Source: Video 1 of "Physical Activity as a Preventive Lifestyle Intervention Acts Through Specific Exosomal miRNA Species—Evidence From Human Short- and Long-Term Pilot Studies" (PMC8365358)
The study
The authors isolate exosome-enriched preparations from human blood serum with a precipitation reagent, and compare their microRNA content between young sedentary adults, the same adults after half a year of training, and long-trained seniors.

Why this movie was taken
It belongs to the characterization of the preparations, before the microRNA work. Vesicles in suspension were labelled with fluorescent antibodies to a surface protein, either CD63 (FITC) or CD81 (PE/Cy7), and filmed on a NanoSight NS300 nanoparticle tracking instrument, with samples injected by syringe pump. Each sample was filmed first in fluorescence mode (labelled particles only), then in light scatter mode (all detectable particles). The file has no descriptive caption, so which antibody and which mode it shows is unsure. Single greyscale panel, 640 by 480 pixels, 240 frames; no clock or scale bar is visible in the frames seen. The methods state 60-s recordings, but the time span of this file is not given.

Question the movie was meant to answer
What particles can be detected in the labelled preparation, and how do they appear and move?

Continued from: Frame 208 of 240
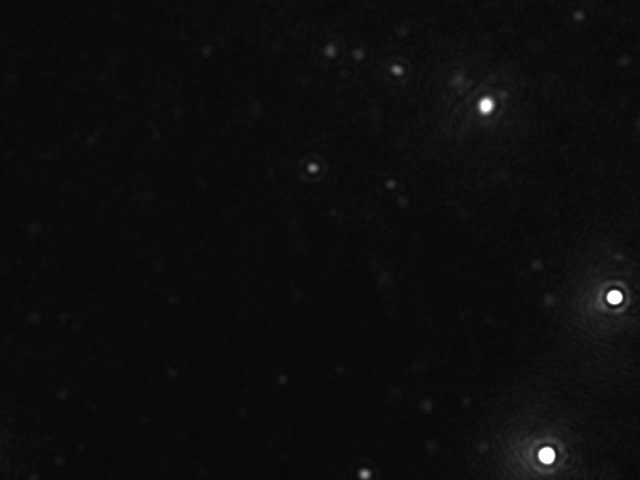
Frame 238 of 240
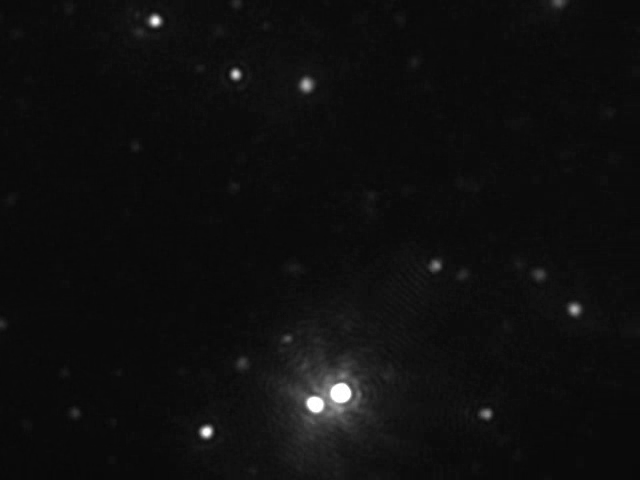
The pump carries one strong scatterer toward a neighbour downstream until the two nearly touch, with no sign that they fuse. The larger body crosses about a third of the field, outpacing the smaller one, and after an uneven start their gap narrows from about an eighth of the field to about a twentieth. Sustained closing fits faster flow at the larger body's depth better than random kicks alone, while sideways Brownian motion probably helps turn the line between them. They still show separate cores and could lie at different depths, so binding cannot be inferred.

The fringes between them broaden as the gap shrinks, as expected for two coherent scatterers. This is the strongest support yet for scatter mode, so the particles still cannot be called CD63- or CD81-bearing exosomes.

The smaller member had saturated within five frames, probably from a faint particle. The other new ringed body loses its large rings and then flickers: it fades almost from view twice and returns to saturation each time, ending at medium brightness, while a neighbour just upstream keeps its own timing. Such repeated, reversible changes again favour depth change or turning.

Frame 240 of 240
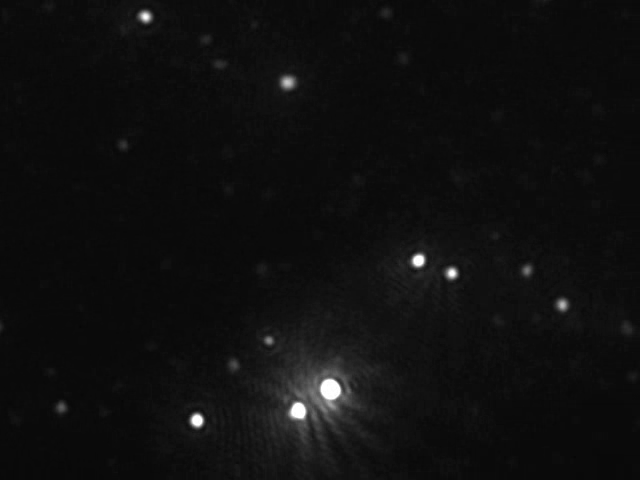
The close pair separates again as the pump carries it, so the two bodies were not rigidly bound. Their gap widens by about 40%, as the smaller moves nearly 3% of the field, drifting sideways away from the larger, which moves about 2%. Brownian kicks of the size seen throughout can reverse a slow approach over two frames, so this does not rule out faster flow at the larger body's depth as the cause of the long approach.

Broad fringes fan out between these neighbours, while much finer ones lie between the smaller and a more distant saturated particle. That spacing fits coherent scattered light, so scatter mode remains likely.

Two upstream neighbours brighten to saturation together; one is the flickering ringed body returning once more. A moderate scatterer below them nearly vanishes in one frame and a ringed one near the upper border fades, consistent with turning or depth changes. The movie therefore ends showing a drifting, diffusing mixture of small and very strong scatterers, without evident fusion or break-up. It cannot show which are exosomes.

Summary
Serum exosomes are passive once isolated: water collisions make them diffuse, fastest when small, while the pump carries them along. Precipitation can also bring down lipoproteins and protein aggregates. Timing is by frame number, because the file's duration is unknown.

The movie opens with a few dozen dispersed particles spanning a wide brightness range (frame 1). They share a steady drift of about 0.9% of the field width per frame but wander individually. A very strong scatterer, probably an irregular aggregate or vesicle cluster, crosses the field. It flares and collapses repeatedly between about frames 102 and 147 without visible break-up; its core leaves by about frame 144. Tumbling best explains its shifting lobes, with optics and perhaps neighbours contributing. Mostly modest scatterers remain at frame 168, when individual steps stand out. An apparent doublet (frame 178) is a single spot again one frame later, so it was not fission. New strong scatterers arrive by frame 208. Two approach by frame 238 and move apart by frame 240. Particles often fade and return independently, probably by changing depth or turning. No fusion or fission is evident.

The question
The movie answers this partly. It clearly shows separate particles, from barely detectable spots to saturated, ringed bodies (frames 1, 107, 132 and 240). They move by common drift plus individual jitter, clearest across frames 1–31 and 167–168. Fringes between neighbours (frames 2–31, 238 and 240) indicate that this is probably light scatter mode, because fluorescence mode uses a filter to block the laser light (PMC11477862). It would then show all sufficiently scattering particles, labelled or not, and cannot show which carry CD63 or CD81, or which are exosomes. Another of the paper's files is frame-for-frame the same recording, so file order does not settle antibody or mode. Without scale or frame interval, the tracks give no absolute sizes or diffusion coefficients. Glare may also have hidden small particles or distorted their images (frames 132–147).

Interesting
1. The preparation contains a few very strong, flickering scatterers among many weak ones. Two other recordings from the paper show similar lopsided, speckled flares, so this body is not a one-off. They could be precipitation-made clumps, lipoprotein clusters or platelet-derived material from clotting, and might carry non-exosomal microRNA; a commercial precipitation reagent has been found to bring down a small share of free microRNA from serum (PMC7457927). I am fairly confident they are large, but unsure what they are. Electron microscopy, size-exclusion chromatography and microRNA measurement in each fraction would test this, as would comparing serum with platelet-poor plasma.

2. Close neighbours repeatedly pass without lasting attachment (frames 1–61 and 238–240). The particles may have little tendency to stick at this dilution, suggesting clumps formed earlier. Confidence is low, because depth is unknown. Three-dimensional tracking without flow, across dilutions and storage times, would test it.

3. Most particles scatter weakly, and brightness varies over time as well as between particles. Brighter particles jitter only slightly less than faint ones (rank correlation about −0.2 over 127 tracks), so brightness is a poor guide to size here. The weak ones could be small vesicles or lipoproteins, which scattering cannot separate. Confidence in the mixture is moderate. Detergent lysis, ApoB depletion and matched CD63/CD81 fluorescence recordings, with antibody-only controls, would help distinguish them.

